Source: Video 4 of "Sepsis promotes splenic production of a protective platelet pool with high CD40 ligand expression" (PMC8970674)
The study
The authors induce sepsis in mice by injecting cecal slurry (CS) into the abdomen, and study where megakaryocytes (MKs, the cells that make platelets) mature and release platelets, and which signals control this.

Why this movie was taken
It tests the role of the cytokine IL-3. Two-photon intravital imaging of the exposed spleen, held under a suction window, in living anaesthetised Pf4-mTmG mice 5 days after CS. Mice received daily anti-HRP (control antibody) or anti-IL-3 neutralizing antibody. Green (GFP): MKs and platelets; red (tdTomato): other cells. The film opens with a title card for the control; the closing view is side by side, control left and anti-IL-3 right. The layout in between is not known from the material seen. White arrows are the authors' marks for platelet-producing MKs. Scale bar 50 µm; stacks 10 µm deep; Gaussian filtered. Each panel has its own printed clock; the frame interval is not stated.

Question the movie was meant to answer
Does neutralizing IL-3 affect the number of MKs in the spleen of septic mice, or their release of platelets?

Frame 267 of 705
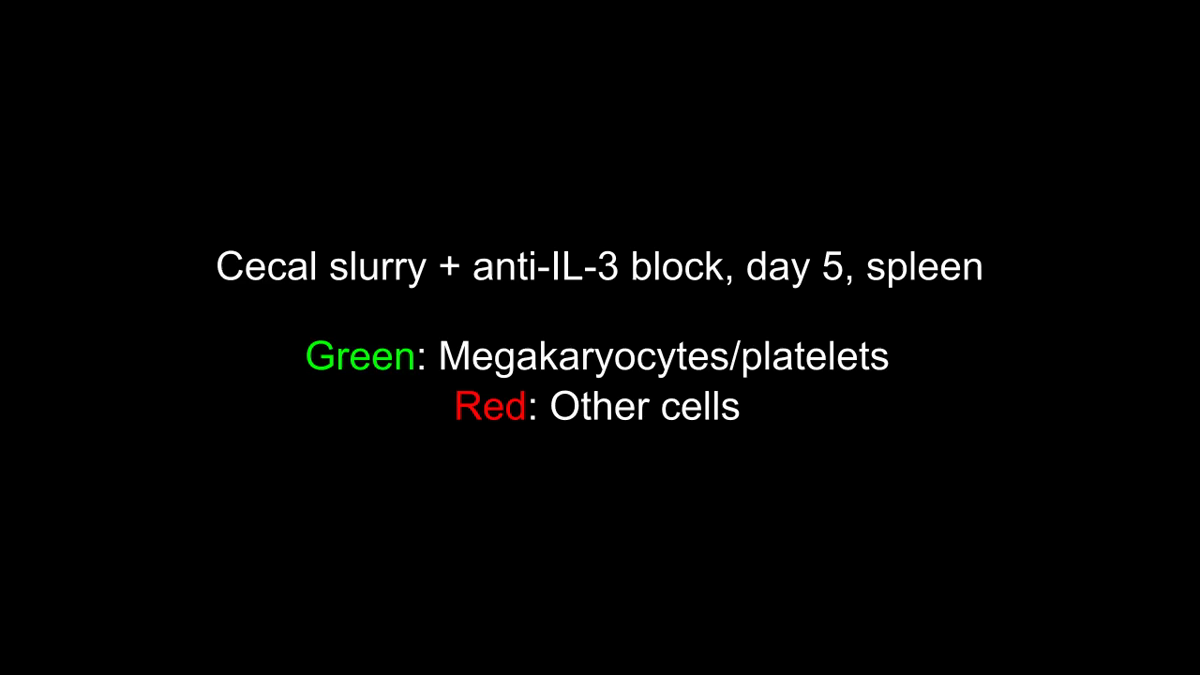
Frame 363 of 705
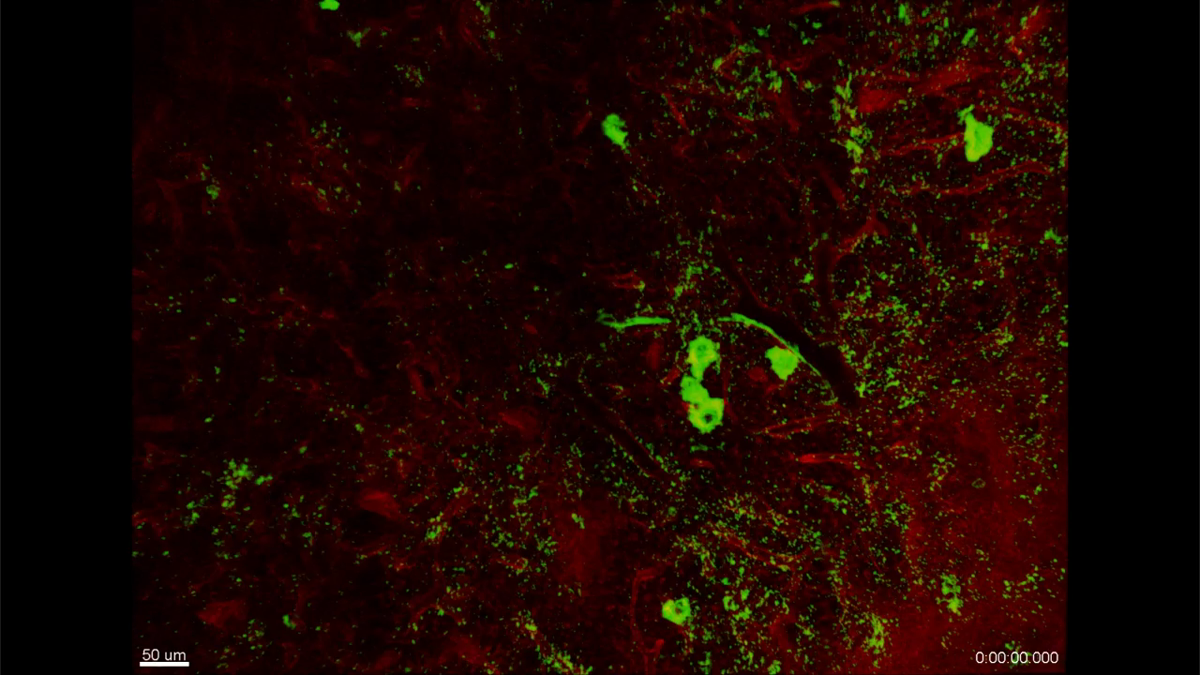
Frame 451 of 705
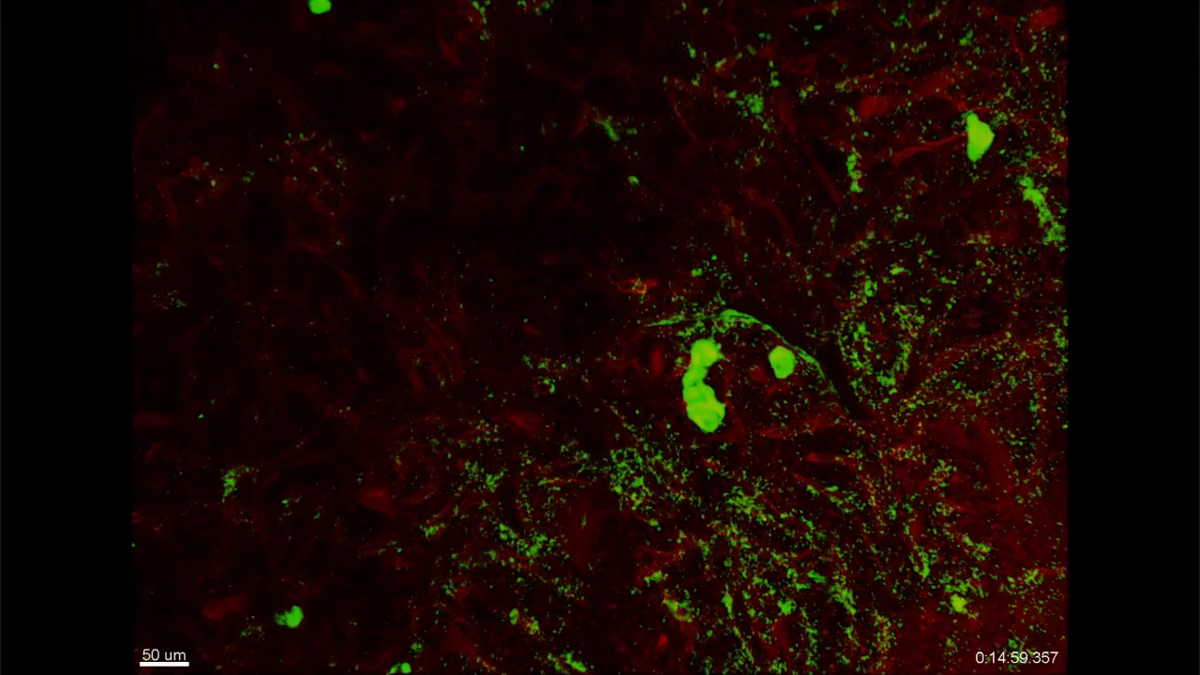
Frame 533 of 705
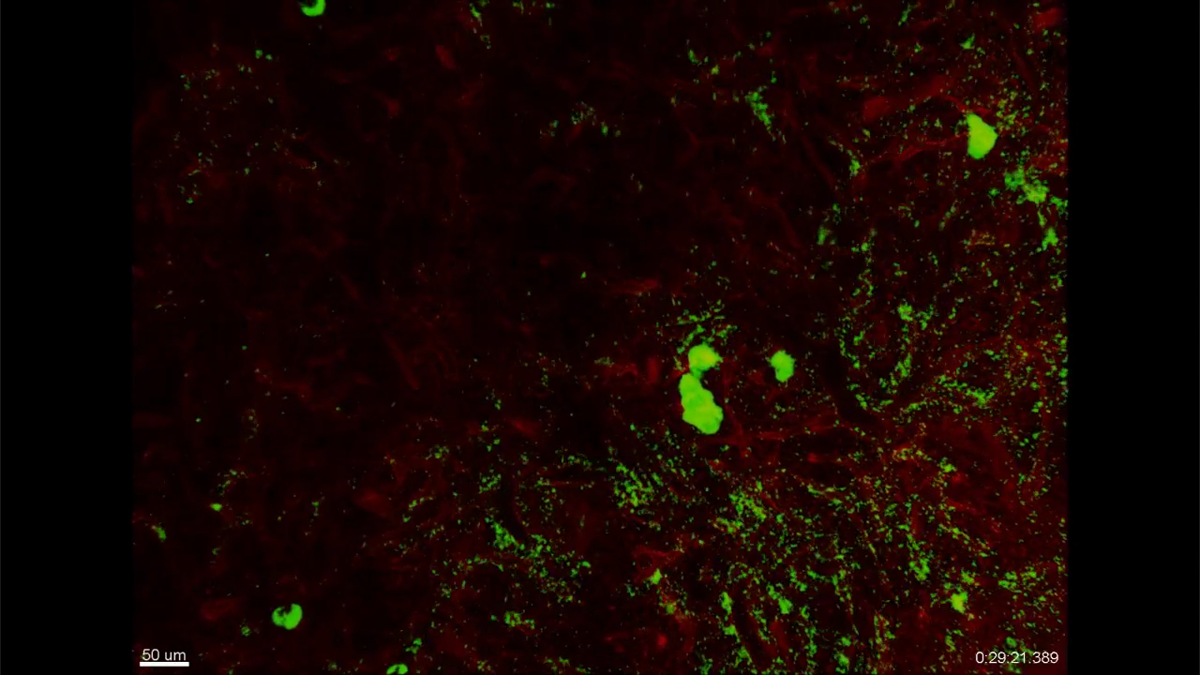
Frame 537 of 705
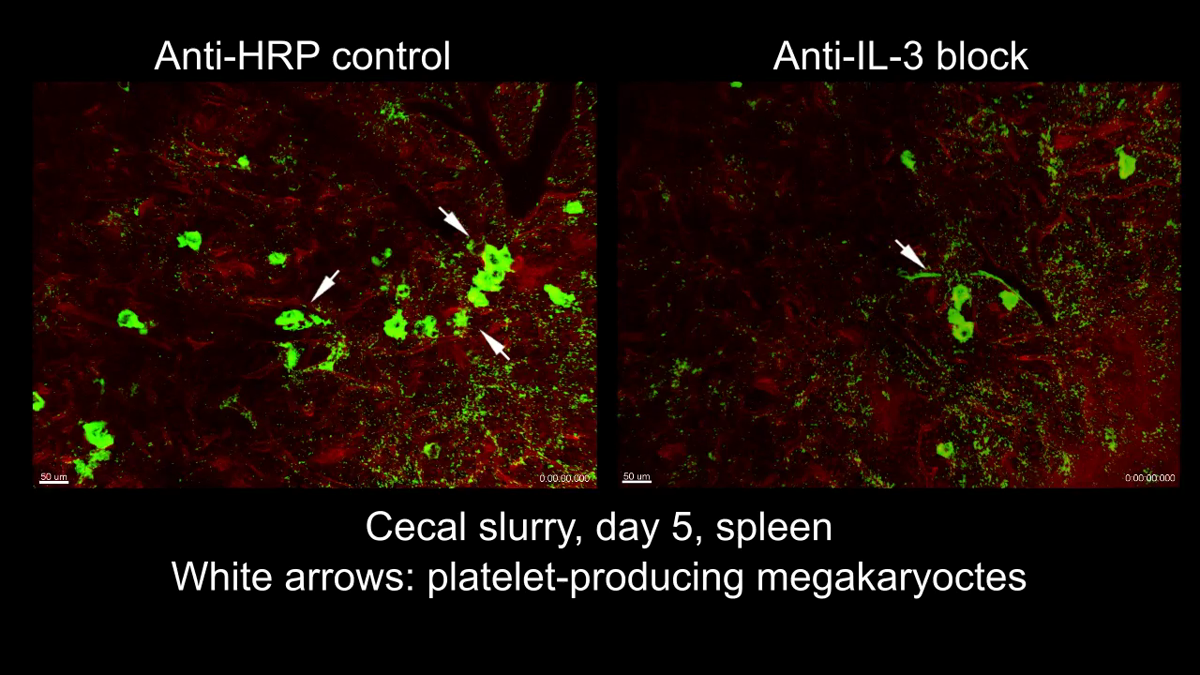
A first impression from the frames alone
A two-part proplatelet-like strand seems to move one way along a channel, slowly, then vanishes abruptly. Seen: the far segment draws in toward the chain over about 8 min, at roughly 3 µm/min. The channel part thins and beads, and at about 17 min a remnant lies further along the channel wall. By the next sheet frame it is gone, while the neighbouring MK and the channel remain. Inference: both displacements run along the channel in the same sense, from beyond the chain toward the channel's far end. This fits a tethered or wall-adherent proplatelet that is dragged slowly and then freed. The slow phase is far below ordinary blood flow speed, so attachment, crawling or very slow local flow would be needed. The chain does not visibly shrink, so the parent is unknown. A moving flattened labelled cell, wall-bound platelets or depth drift could look similar.

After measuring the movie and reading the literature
A platelet-forming thread disappears along a spleen vessel
In one septic mouse spleen treated with anti-IL-3, a long green thread beside a dark vessel thins and beads for about 17 minutes and then its downstream half disappears from view within 40 seconds and does not return; this fits ordinary shedding of platelet-forming fragments, from a strand the authors already marked with an arrow, but breakage itself was not shown.

The tests that would settle this cannot be run on these files: there is no deeper stack to show breakage, no plasma dye for flow, no vessel label, and no tubulin marker. What follows rests on one strand in one mouse.

At the start a smooth GFP strand, about 280 um long, runs past a chain of three megakaryocytes and along the wall of a dark, branching channel. Its two parts appear joined at 10-12 min across a crossing, platelet-filled vessel.

Two things happen. First, the far end draws in toward the chain, at about 6 um/min for five minutes and then about 2.5. This is not clean movement. The slab is drifting at the same time: red texture decorrelates, a nearby megakaryocyte shrinks, and an unrelated channel disappears by about 14 min. The segment's interior moves only about half as far as its tip and dims in place. Slow dragging is therefore unproven.

Second, the channel part beads and goes. Its distal piece advances at least 37 um between 16.3 and 17.0 min, is absent at 17.6 min, and stays absent for the remaining 12 min, while the rest of the field is steady. The part by the chain persists as a tuft and puts out threads again, so the strand as a whole does not vanish.

Several measurements go against the reader's account. The distal end moved back as well as forward before the loss, and dips in strip correlation of similar size occurred without loss. In Video 1 a similar wall strand disappears for a frame and later returns. A piece swinging out of a 10 um slab could look the same, so I put true shedding at about 0.6. The chain shows no loss of area, and the parent is unknown.

A similar strand was seen by eye in 2 of 3 other movies opened: septic spleen without antibody and saline marrow, so I see no reason to tie it to anti-IL-3. Video 5 showed none on a coarse look.

The authors knew this strand: Figure 4F and the side-by-side view put the arrow on it, and the caption speaks of megakaryocytes releasing proplatelets. The passages I read do not time it. The nearest opened work, PMC6211653, describes extension, retraction and free pieces of such protrusions in marrow vessels; PMC10572188 shows live shedding in embryos with the same reporter. What is left is a timing for one example of a familiar event, and a warning that focus drift mixes with slow retreat in this movie.

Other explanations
(1) Strand swings or sinks locally out of the 10 um slab: fits the flicker and the return in Video 1; the 12-min absence speaks somewhat against it. ~0.25 for the fast loss.
(2) Whole-field focus drift or tissue deformation: red correlation to first frame 1.00 to 0.74, nearby MK 830 to 475 px, an unrelated channel gone by ~14 min. ~0.5 that it dominates the slow retreat; ~0.05 for the abrupt loss, when the field is steady.
(3) Crawling flattened labelled cell: no body or nucleus seen, strand breaks into changing beads; ~0.05.
(4) Wall-bound string of platelets: smooth continuous strand at the start argues against; not excluded without tubulin; ~0.1.
(5) Bleaching or display scaling: excluded for the loss, neighbours keep their intensity.

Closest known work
Nearest opened: PMC6211653 (passages). Marrow MK extensions in a sinusoid protrude and retract over 20 min, not in coordination; free detached pieces are found; detachment mechanism called unclear. Same: long intravascular extensions, similar time scale. Differs: marrow, no sepsis. Left as new: only a timing for one splenic strand.
PMC8970674 (opened): same strand, marked, not timed.
PMC10572188 (opened, passages): live shedding from buds or proplatelets over 10 um in Pf4-mTmG embryos; same reporter, embryonic liver and yolk sac.
PMC6194603 (opened, passages): microtubules in proplatelet models, background.
PMC8063926, PMC5481742: abstracts only.

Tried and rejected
Splice or clock jump at the loss: none. Whole-field focus jump at the loss: none, but slow drift throughout. Chain as parent, by area: flat, near saturation, so volume loss could be missed. Rigid sliding of the left segment: accounts for about half of the tip retreat; matching to t=0 hit the 10 px search limit and was not used. Strip correlation as a marker of the loss: not specific, similar dips occur earlier. Strictly one-way motion: rejected for the distal end. Literature searches found no open paper timing splenic proplatelets.

